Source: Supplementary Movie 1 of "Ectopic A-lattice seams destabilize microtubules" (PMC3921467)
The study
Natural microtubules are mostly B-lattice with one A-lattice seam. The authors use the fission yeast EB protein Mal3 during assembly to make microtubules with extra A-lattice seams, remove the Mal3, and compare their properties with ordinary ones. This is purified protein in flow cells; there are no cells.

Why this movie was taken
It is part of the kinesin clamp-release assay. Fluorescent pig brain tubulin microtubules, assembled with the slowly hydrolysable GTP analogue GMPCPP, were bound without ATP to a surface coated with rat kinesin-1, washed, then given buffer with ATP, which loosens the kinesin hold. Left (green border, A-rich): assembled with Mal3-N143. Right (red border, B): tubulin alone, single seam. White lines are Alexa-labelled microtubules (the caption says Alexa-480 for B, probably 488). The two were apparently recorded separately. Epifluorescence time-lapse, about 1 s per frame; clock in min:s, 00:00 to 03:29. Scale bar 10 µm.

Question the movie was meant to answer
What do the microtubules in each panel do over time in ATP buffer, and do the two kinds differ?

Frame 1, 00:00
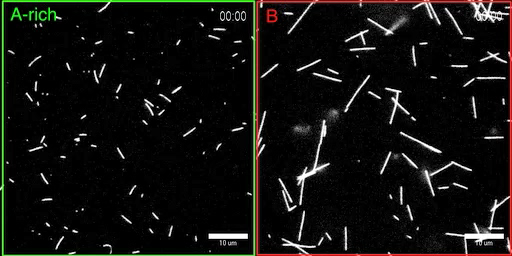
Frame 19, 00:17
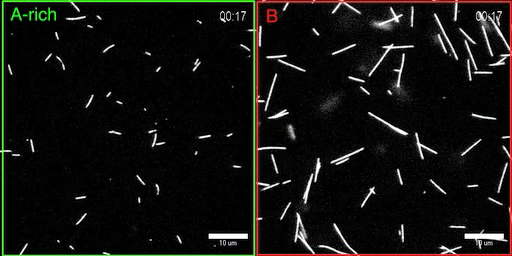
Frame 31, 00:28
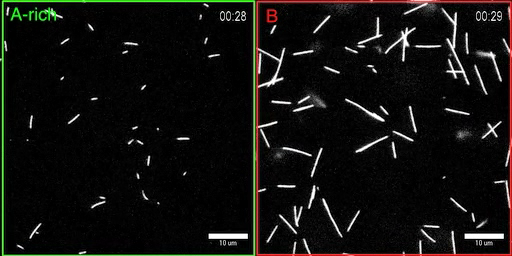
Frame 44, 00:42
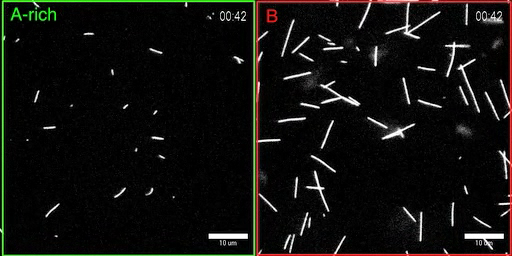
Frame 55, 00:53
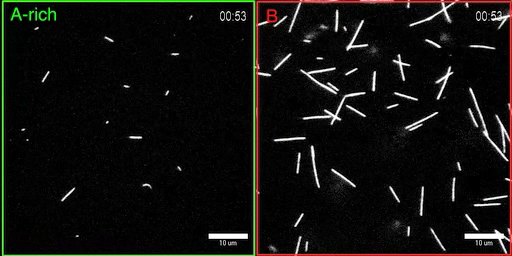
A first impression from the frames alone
A-rich microtubules lose tubulin from one end at a time, either end can fail, and the choice persists. Seen: in roughly 16 shortening polymers the leading end lagged while the trailing end kept about 0.5 µm/s; in 9 the trailing end closed in at 0.7-0.8 µm/s while the leading end kept normal speed. In well-followed cases (01:33-01:48 leading, 02:01-02:18 trailing) the same end went on losing until a speck remained. Known: surface kinesin-1 moves microtubules minus end first, so leading is presumably minus. Inference: if extra seams weakened the whole wall equally, both ends might be expected to fail together. One-ended, self-sustaining loss suggests that a local opening at one end starts a front, perhaps where a seam or lattice mismatch reaches the tip. Motors pushing or pulling on the leading end could bias the ratio.

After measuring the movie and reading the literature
Weakened microtubules usually dissolve from one end
In 23 of 24 measured shrinking episodes, microtubules built with extra lattice seams lost about 0.2 micrometres per second from just one end, front or back, while the other end stayed put; where the start was seen, they had been nearly stable beforehand.

The cause cannot be tested in this movie: polarity, seams and leftover Mal3 are not marked, and no ends were cut. What can be tested is which end shortens.

Microtubules assembled with Mal3-N143 shorten as they slide over kinesin, and the paper gives one pooled rate per polymer. Following each end separately, 23 of 24 shrinkage episodes in the A-rich panel are one-ended: 14 leading, 9 trailing; one is mixed. The failing end loses about 0.2 um/s and the other stays within about 0.02 um/s of its neighbours' speed. The count is 22 of 24 if the reference speed is moved either way and 31 of 33 with looser limits; simulated two-ended loss is recognised correctly. No scored episode switched ends, and 20 of 24 were followed to about half a micrometre. The reader's observation is confirmed. Failing tips are as sharp as quiet ones, so they have not lifted out of focus.

In the 13 episodes with an observable past, all were nearly quiet first (<0.02 um/s), then lost length 19 to 300 times faster; 11 had lost no more than 0.15 um, while two had lost 0.2-0.3 um. The other 11 starts were not seen.

The reader argued that one-ended loss speaks against an evenly weakened wall. That does not follow. Onsets are rare and episodes short: independent ends predict 0.9 second-end failures, or 2.9 if only failing polymers are counted, against at most one seen (P=0.22). Independence is allowed, not proven. More informative: in nine one-ended polymers watched while quiet, loss ran to near the tip that had been stable. That favours a state of the tip, or a cap below 0.6 um, over long zones of weak lattice. A motor bias is not shown (14:9, p=0.40) and not excluded.

Movie 2, made with full-length Mal3, limits the claim. Loss there is slow, gradual and greater at the trailing end in 20 of 21 polymers (18 with another reference speed), and strictly one-ended in 19 or only 10 of 21. Free choice of end and abrupt starts are thus seen in one recording.

The nearest paper is the source. Its Fig. 2b kymographs show one-edge bending, its text reports abrupt rate changes, and Fig. 7 proposes cracks spreading from the ends. It sums both ends and resolves them only for GDP microtubules. New here are the end-by-end count, the quiet phase and the hazard test. Published kinesin-surface damage is splitting or slow wear. I class this as a new case of catastrophe-like end failure. Decisive tests: polarity-marked, unsaturated recordings, and cutting quiet polymers to see whether both new ends run.

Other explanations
1. Lengthwise zones of different A-lattice content (the authors' view), reached by slow erosion, or the same idea as short stable caps. FOR: earlier EM by the authors reports mixed lattices; k50, 64, 80, 173 erode slowly; k37 and k170 lost 0.2-0.3 um first. AGAINST: 11 of 13 lost <=0.15 um before failing, then in 9 one-ended MTs nearly everything went, up to near the tip that had been stable. Caps under 0.6 um escape this test. About 0.3.

2. Motor-driven damage at the leading end. FOR: leading-end splitting is reported on kinesin surfaces. AGAINST: 9 of 23 fail at the trailing end, rates match, 14:9 is not significant, and Movie 2 favours the trailing end. Not tested: motor density or a minus-end motor; a bias of this size cannot be excluded with n=23. About 0.1.

3. Intrinsic plus/minus difference. Kinesin-1 moves MTs minus end first (established knowledge). Fits Movie 2; does not fit 14:9 in Movie 1. About 0.03 as main cause here.

4. Focus, bleaching, thresholding. Should draw in both ends; tips stay sharp, and the simulated control recovers the right end. About 0.02.

5. Both ends always dissolving together. Excluded as the description of 23 of 24 fast episodes.

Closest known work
Nearest: PMC3921467 (source, opened). Same data; abrupt rate changes, kymographs and a crack-propagation model are already there. Left as new: the end-by-end count (23 of 24 one-ended, 14:9), the near-stable phase before failure in 13 of 13 observable cases, and the hazard test.

PMC5175155 (opened, passages): kinesin surfaces split MTs lengthwise from a frayed leading end; also summarises molecular wear (Dumont 2015, not opened) as slow loss from MT ends. Same assay type; other mechanism and speed.

PMC5522458 (opened, passages): AFM of protofilaments splitting from leading ends; splitting, not continuous shortening.

PMC10505170 (opened, passages): multi-phase depolymerisation of single-isotype GDP plus ends, ascribed to regional lattice differences.

PMC8713758 (opened, passages): drug-induced lattice defects promote plus-end catastrophes micrometres away.

PMC9788831 (opened; passages were general background): its abstract reports varying seam number and holes; no shrinkage by end.

PMC7423891 (abstract only): GMPCPP islands and depolymerisation kinetics.

No paper found that scores which end fails in multi-seam GMPCPP MTs; the search covers openly licensed titles and abstracts only.

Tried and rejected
Against or null: leading-end bias 14:9, p=0.40; lead versus trail rate, p=0.55; failing-tip taper, none (0.34 um both), limited by saturation. k214 is two-ended; k208 and k72 become mixed when the reference speed is moved, and k80 at looser limits. k37 and k170 lost 0.31 and 0.20 um before failing, which suits slow erosion. With failing MTs only, 2.9 second-end failures are expected against 0-1 seen (P(0)=0.06), so strict independence is only just comfortable. The quiet spell of nearly three minutes is one MT (k37); the next longest is 65 frames. Collisions as trigger: nearest object at onset 2.5-20 um centre to centre, 12 of 15 beyond 4 um; not excluded for k64 and k100. Movie 2: the first comparison gave p=0.15, spoiled by MTs that slowed or were mis-linked; length >1.8 um, uninterrupted tracks and robust slopes gave the trailing bias, a filter chosen after seeing the traces, and strict one-endedness there falls from 19 to 10 of 21 with the other reference speed. Tracks 126 and 170 have speed changes or link errors, so their totals in a check were not used; the episode in 170 was measured after normal speed resumed. B-panel flags viewed were mostly crossings; three of nine were not viewed.

